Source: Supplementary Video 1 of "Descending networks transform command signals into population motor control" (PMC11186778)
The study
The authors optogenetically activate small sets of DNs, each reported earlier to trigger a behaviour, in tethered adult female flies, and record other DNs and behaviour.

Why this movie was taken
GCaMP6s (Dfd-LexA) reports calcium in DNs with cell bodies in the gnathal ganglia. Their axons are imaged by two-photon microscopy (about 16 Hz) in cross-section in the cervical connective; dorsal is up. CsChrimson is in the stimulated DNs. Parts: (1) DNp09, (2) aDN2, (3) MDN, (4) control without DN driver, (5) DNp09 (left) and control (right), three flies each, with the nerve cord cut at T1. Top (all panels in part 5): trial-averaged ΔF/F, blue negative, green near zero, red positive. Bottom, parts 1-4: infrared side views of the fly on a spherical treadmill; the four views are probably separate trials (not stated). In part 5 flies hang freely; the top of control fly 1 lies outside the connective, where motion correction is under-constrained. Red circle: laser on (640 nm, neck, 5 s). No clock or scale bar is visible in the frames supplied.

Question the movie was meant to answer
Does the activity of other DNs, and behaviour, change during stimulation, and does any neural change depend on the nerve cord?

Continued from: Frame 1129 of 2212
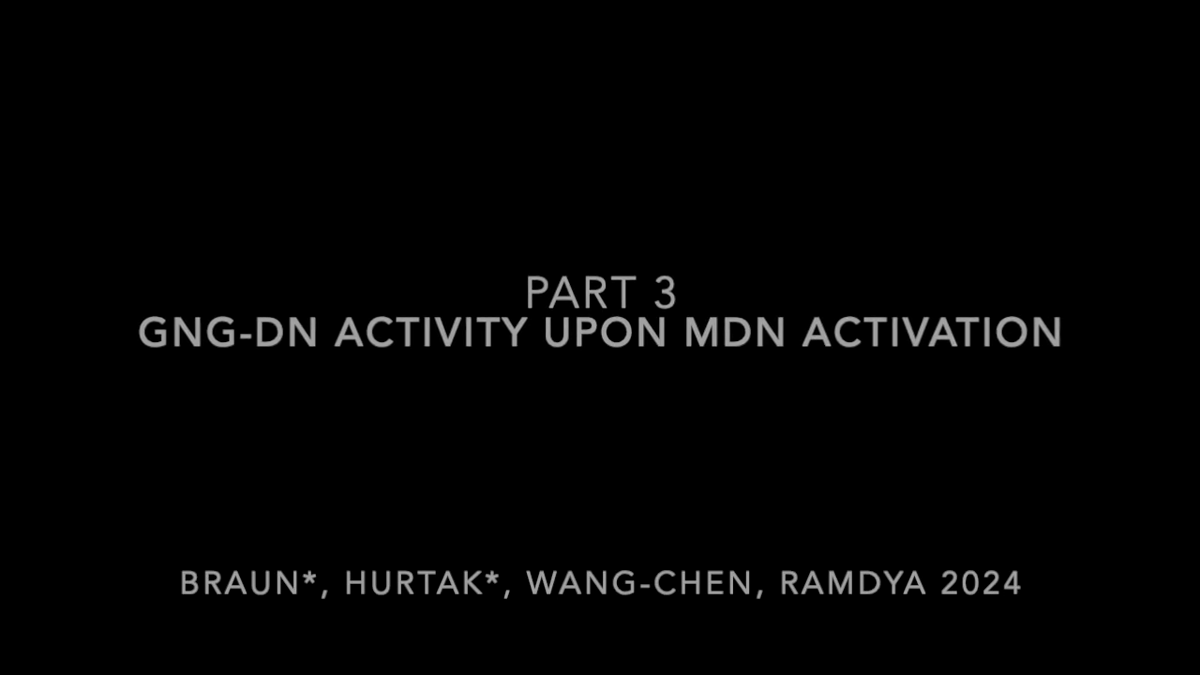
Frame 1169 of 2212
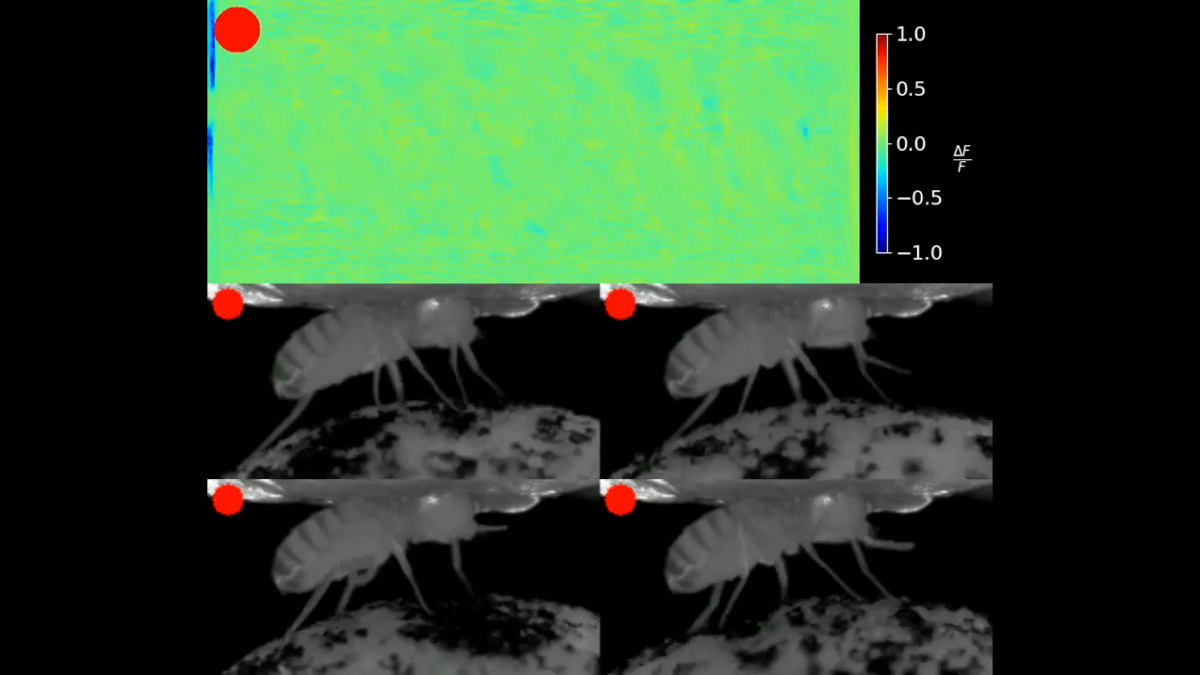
The descending neurons show no broad recruitment just after MDN stimulation begins. Before the light, their calcium stays close to baseline, with faint flicker and one small, brief rise. After onset, weak decreases appear across the connective, slightly stronger than that flicker, with only faint rises between them. CsChrimson should already be depolarising the MDNs, but GCaMP6s has had little time to report DNs recruited downstream, and a fall this early is more likely tissue displacement than lost firing. One lateral edge turns strongly negative while the other turns faintly positive, which fits a shift, though the first edge was already drifting before the light.

The flies were already stepping, and in two of them the ball can be followed between views: it turns toward the tail, so they are walking forward. The other two change leg posture over a ball whose motion is less consistent or too hard to follow. Now two stretch a hindleg far back, as backward stepping requires, but similar reaches occurred before the light. Forward walking at baseline makes a reversal at light onset a clear test of MDN drive.

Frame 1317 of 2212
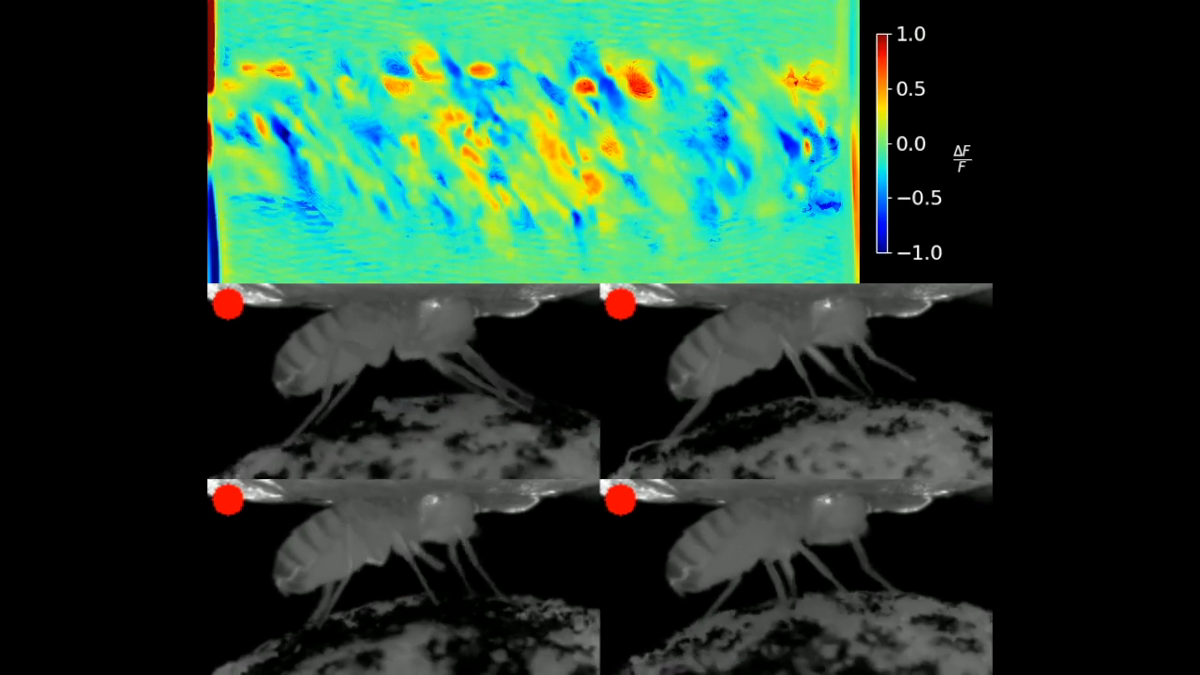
MDN drive makes the flies walk backward and coincides with a mixed response in the descending neurons: some are probably recruited, but without the broad, mostly positive rise seen with DNp09. Weak GCaMP6s rises appear near the midline first. They then strengthen, joined by compact dorsal sites, and hold close to a plateau until the stimulus ends (the marker has just left the calcium panel). From other work, MDN cell bodies lie in the brain proper, so these axons should belong to other cells, perhaps excited by MDN within the brain.

Decreases grow over the same period, often beside rises, and cover about twice the area of strong rises. DNs used in forward walking could be falling quiet, but the slanted pairing and changing edges, one partly flipping sign, suggest displacement contributes substantially.

In all four views the ball now turns toward the head in roughly four of every five steps that can be followed, beginning within the first second, with long backward hindleg reaches. At least two of these flies had been walking forward just before, so MDN reversed their direction. Movement is slower than the DNp09 walk, and two flies pause or briefly reverse late on. Sustained stepping without broad recruitment weakens the idea that stepping alone drives the DNp09 response, though direction and speed differ too.

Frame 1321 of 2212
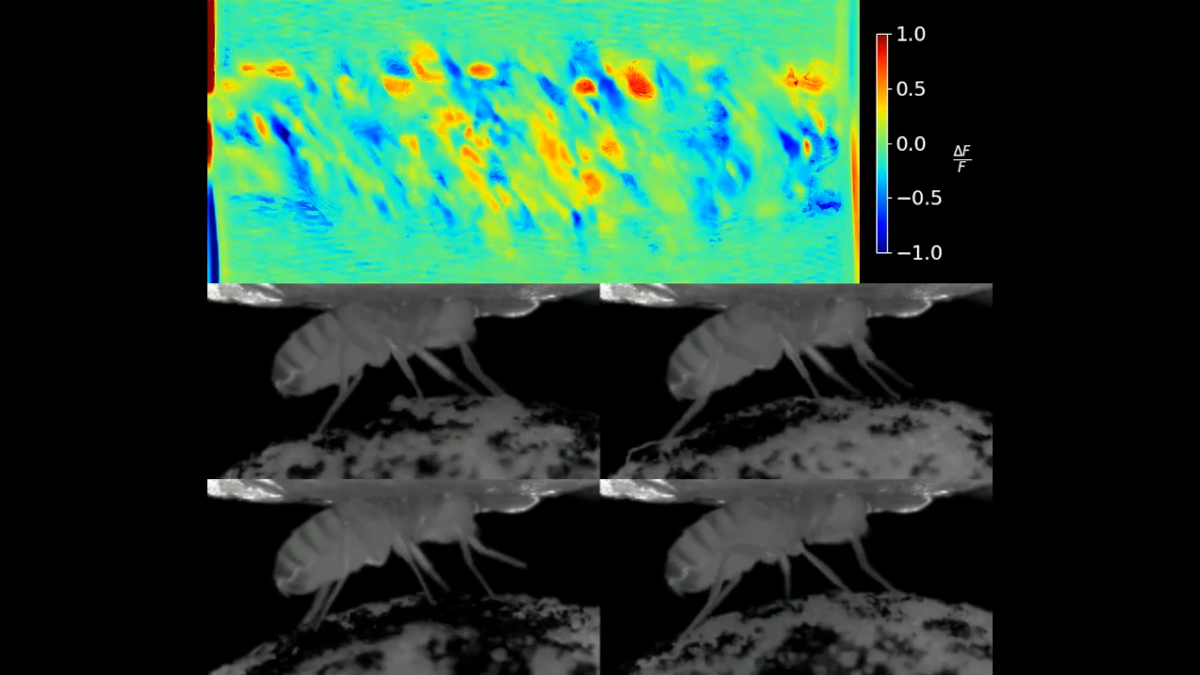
The MDN drive has just ended, but the recruited descending neurons show no visible change, and backward stepping has not yet stopped in at least one fly. The laser marker and the glint on the head have both gone. GCaMP6s rises near the midline and dorsally, and the neighbouring decreases, look the same. CsChrimson current should already be shutting down, so residual calcium is enough to explain this over roughly a tenth of a second.

In one fly, a recognisable ball patch shifts headward, along with a planted hindleg, while the outstretched forelegs draw back, so the backward walking of the stimulus carries on for one more step; a second ball also creeps headward. A command already passed to the leg circuits, or the ball's own momentum, could carry this step past light-off. Another fly lifts a foreleg forward and a third keeps its hindleg far back on a nearly still ball, so the legs share no common response to light-off.

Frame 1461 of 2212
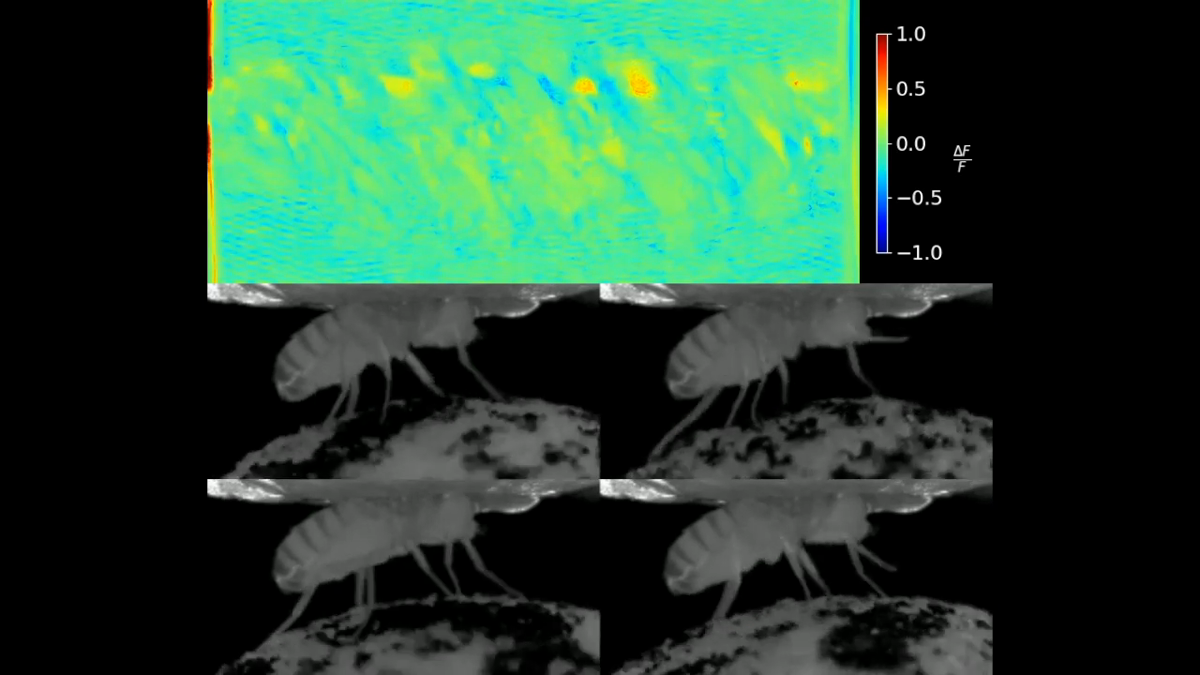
The descending neurons recruited during MDN drive return most of the way to baseline in roughly 5 s, judged against the stimulus length, but not in step. GCaMP6s rises near the midline lose half their height in about two seconds and are nearly gone now. Several compact dorsal axons fade more slowly, and two of them still hold about half of their peak, near a third of full scale. Slow calcium clearance probably explains much of this, with the dorsal axons starting higher, clearing more slowly or still spiking.

Most decreases fade too, leaving the dorsal rises largely without negative neighbours. Those sites also hold their positions while parts of the lateral edges switch sign. Both points favour real calcium there, so I probably gave displacement too much weight for the dorsal axons, though not for the paired stripes elsewhere. A brief, very strong spot at the dorsal margin, outside the main axon field, is probably not a DN response.

Backward walking ends almost with the light. In three views the ball is nearly still within a fraction of a second, and one fly adds a few more backward steps; over the following two to four seconds all four turn the ball mainly toward the tail again, so forward walking returns. Because the dorsal calcium outlasts the backward walking, that behaviour does not sustain it.

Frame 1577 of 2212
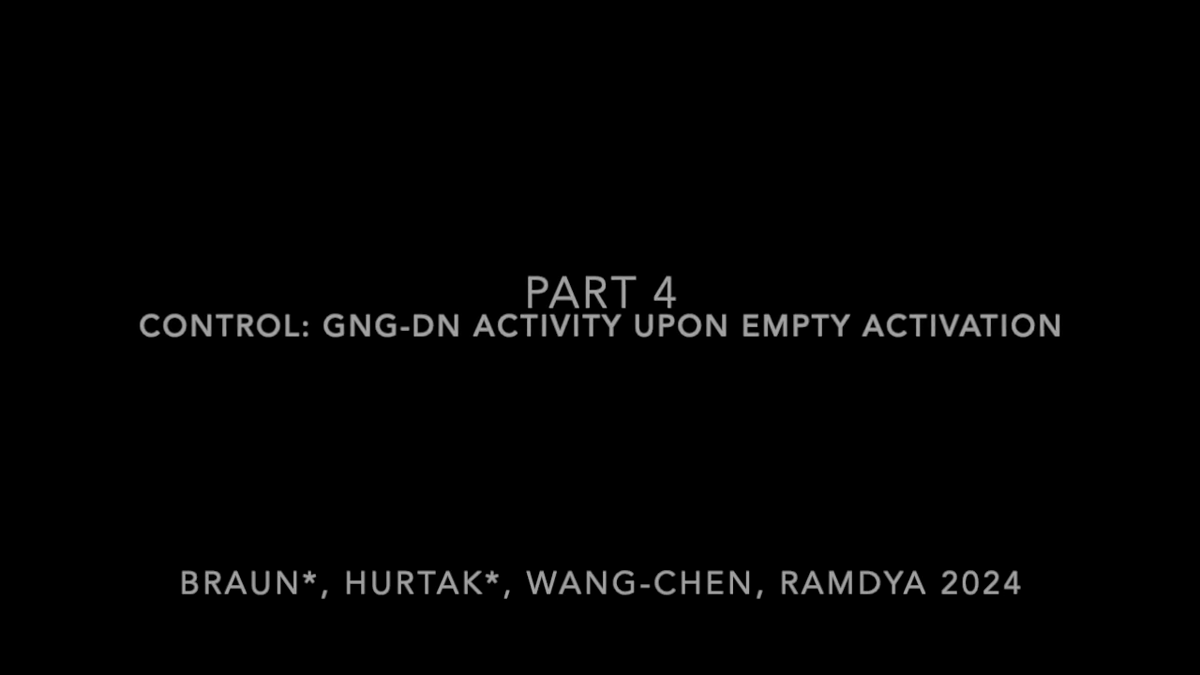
The descending neurons and the flies are out of view behind a title card announcing the control, so nothing can yet be said about their response. The MDN recording ended with a few dorsal axons still raised, two near a third of full scale, so their full return to baseline was not shown.

The control flies lack a DN driver, so the laser should not directly excite DNs through CsChrimson, yet it still delivers light and some heat to the neck. If gnathal-ganglion DNs rise here as they did with DNp09, visual, thermal or arousal responses would explain much of that recruitment. If they stay near baseline while the flies step, the earlier rises more probably depend on the driven DNs. A flat control would not, however, exclude feedback or tissue displacement caused by the evoked behaviour, since that behaviour should be missing too.

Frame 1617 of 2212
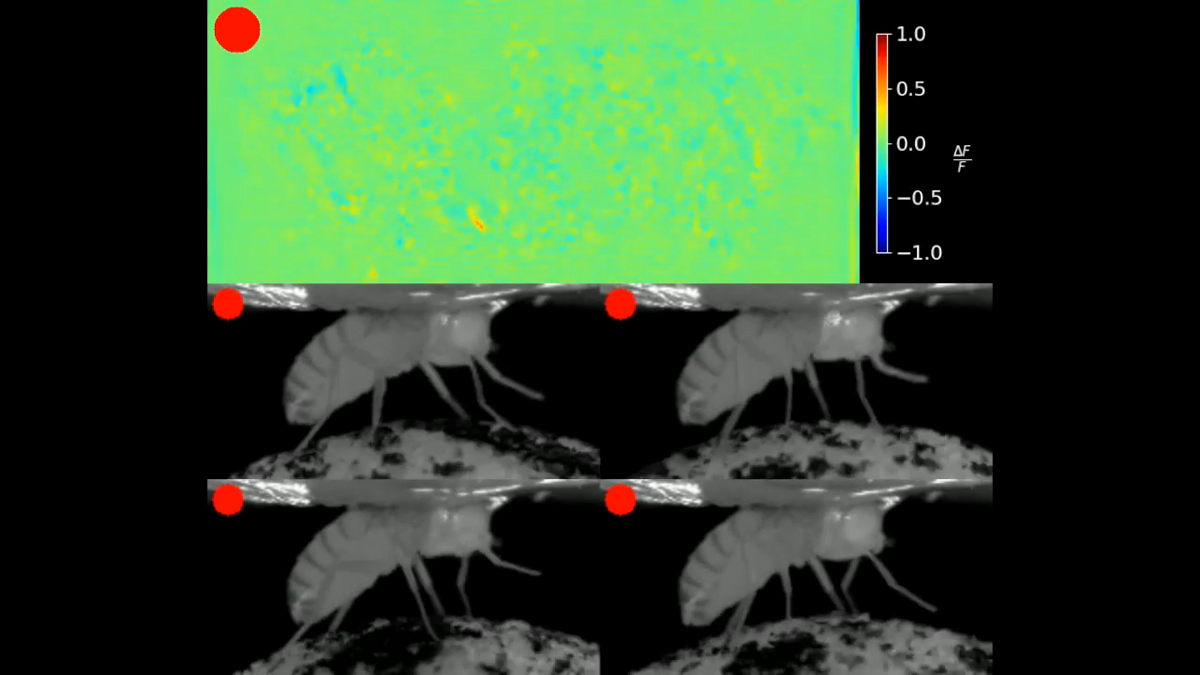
The descending neurons show no broad recruitment just after light onset in these control flies, which have no DN driver. Before the light, their calcium stays near baseline, with fine flicker and a dorsolateral cluster whose rises and falls swap places, as a slightly moving axon's would. Now a faint mosaic of small rises and falls covers the connective; it had already begun to grow shortly before the light and is not much stronger than at the start of the recording. One compact ventral site reaches about half scale, but most of that rise came before the marker appeared, so it is probably spontaneous firing or displacement rather than a response. GCaMP6s has had little time to report any slower response.

A similar mosaic followed aDN2 and MDN onset, so those earliest changes need not reflect the driven neurons. Movement, or a response to light or heat, could produce them.

The flies were already stepping, mostly forward where the ball can be followed. All four now reach a foreleg forward, but most did so before the light, so this posture alone says little about grooming.

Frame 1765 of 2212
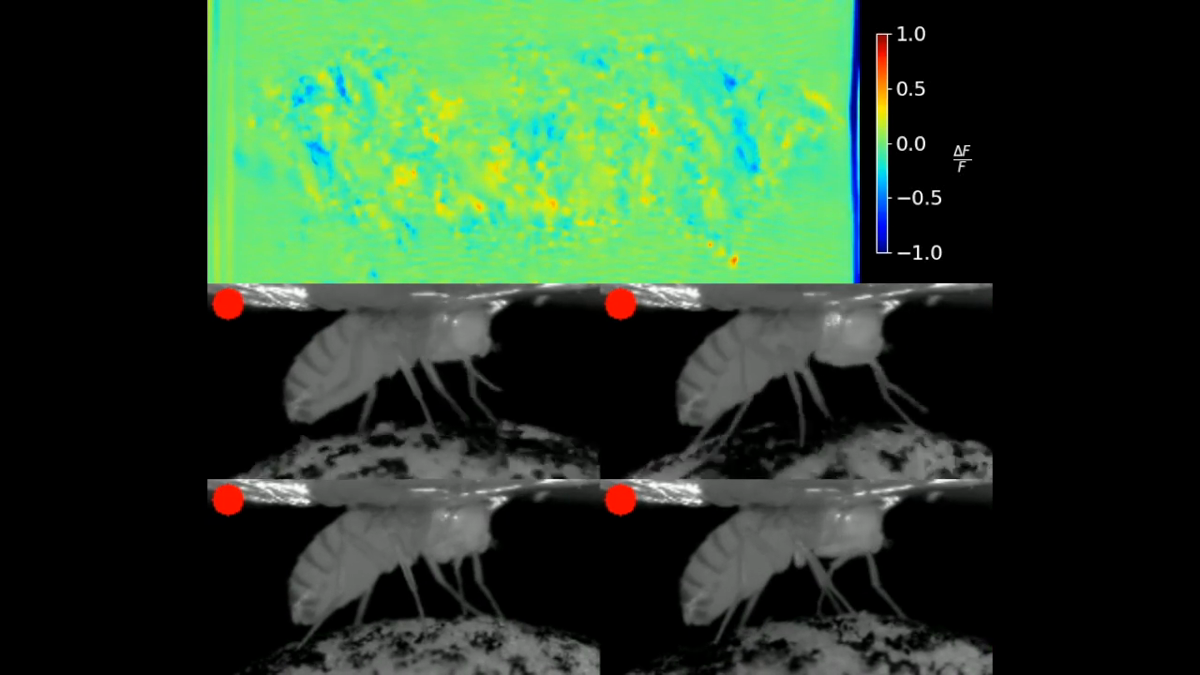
Without a DN driver, the light produces no broad, mostly positive recruitment of the gnathal-ganglion descending neurons, so the DNp09 response probably depended on driving DNp09 rather than on light, heat or ongoing stepping alone. The control is not flat, though. Weak GCaMP6s rises and falls build up together over the stimulus and are still present at its end (the marker has just left the calcium panel). Small rises lie mainly ventrally and beside the midline, with a decrease at the midline itself and deeper, elongated decreases on both sides. They are small: under 1% of the axon field exceeds 0.3 and just over 1% falls below −0.3, against about a fifth of the field above 0.3 with DNp09 and nearly half below −0.3 with aDN2.

One imaged edge also becomes strongly negative, so slow tissue displacement, perhaps from warming or a posture change, could explain much of this; weak light- or movement-related DN activity could add to it. The weak lateral decreases resemble those with aDN2 in place but not in depth, so light alone does not account for the aDN2 decreases.

The flies share no sustained behaviour. Two keep changing stance over a turning ball, with raised forelegs. One stops in the first second and stands; another briefly steps backward, then walks again and settles late in the stimulus. Brief backward steps and halts therefore occur without a driver, but not in all flies together as with MDN or aDN2.

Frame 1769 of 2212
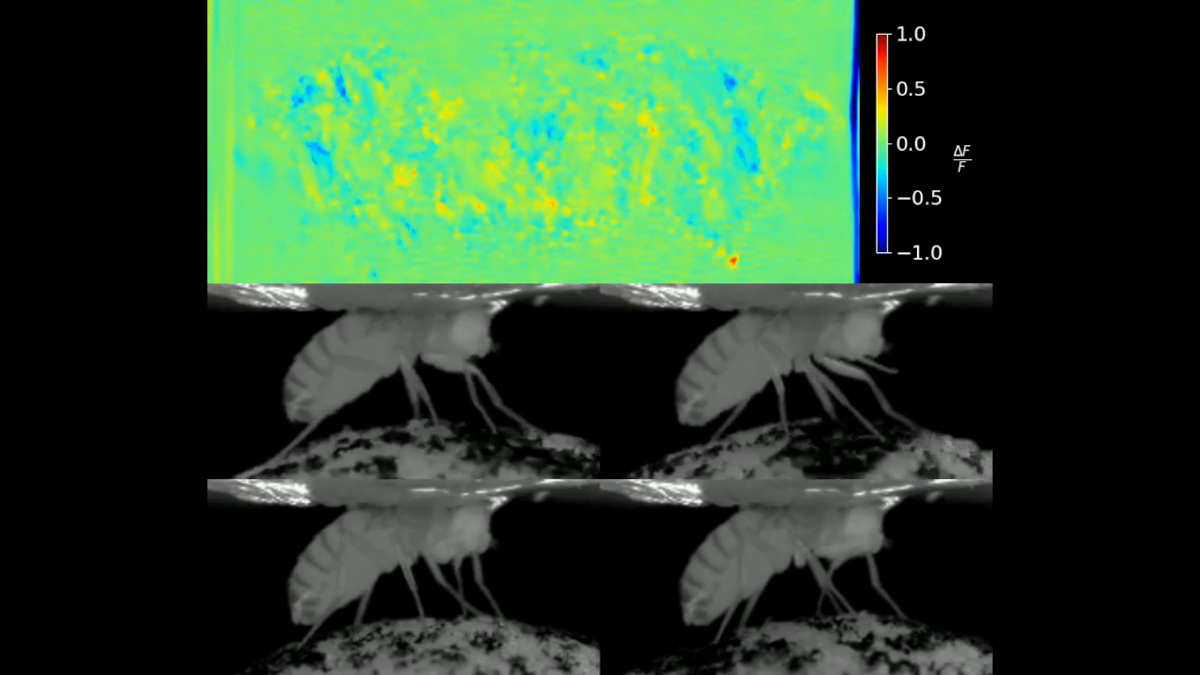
In these driverless flies, light-off brings no immediate change in the descending neurons and no shared change in behaviour. The laser marker and the glint on the head are gone, yet the GCaMP6s mosaic is almost identical, including the midline and lateral decreases. The panel has refreshed, because one ventral-margin site strengthens slightly while its neighbour weakens, a difference small enough to be flicker. The rises and falls therefore outlast the light, so stray laser light reaching the detector is an unlikely cause. Slow tissue resettling or residual calcium remains possible.

Two flies change leg configuration, one stretching a hindleg far back and the other raising a foreleg, with the ball pattern altered beneath at least the second. The other two hold their stance on a nearly still ball, as they did before light-off. Ongoing stepping in individual trials explains this better than a response to darkness. Far-back hindleg reaches thus occur without a driver, so on their own they do not mark backward walking; the direction of ball rotation is the better sign.

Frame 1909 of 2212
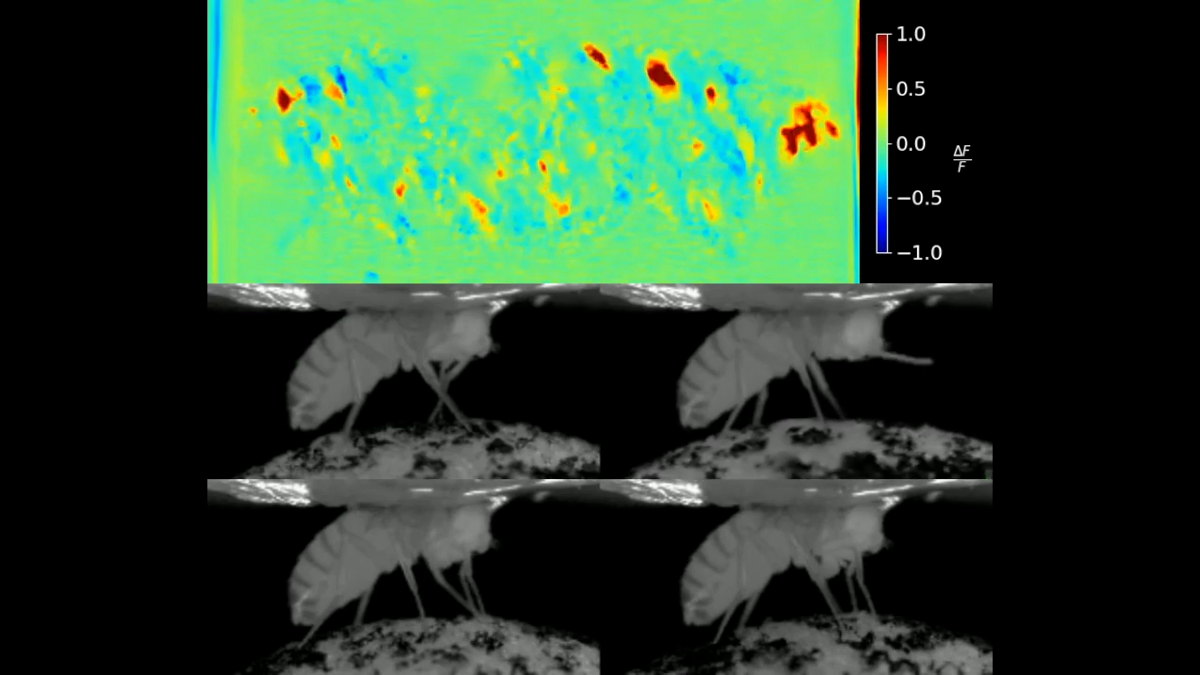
Several descending neurons or neighbouring structures brighten sharply in these driverless flies, but only near 5 s after light-off (judged against the stimulus), so this is unlikely to be a direct response to light. The midline decrease fades first, over about two and a half seconds, then ventral sites climb gradually to near half scale. Only in the last third of a second do a few dorsal and lateral sites, widely spaced across the connective, leave baseline together and approach saturation. Spontaneous firing in a few trials could do this, as could a sudden movement; the imaged edges drift earlier but barely change during this jump, which gives no direct support for a large sideways shift. The rise has not ended when the recording does, so its duration is unknown. The large lateral cluster lies at the margin of the axon field, where dim baseline fluorescence could exaggerate ΔF/F.

One fly steps, then holds what is probably a foreleg straight ahead, another settles after about two seconds, and two stand on a still ball throughout, so no shared behaviour explains the rises. Compact, intense dorsal sites can therefore appear without a driver; the sustained, stimulus-locked timing of the MDN dorsal rises sets those apart.

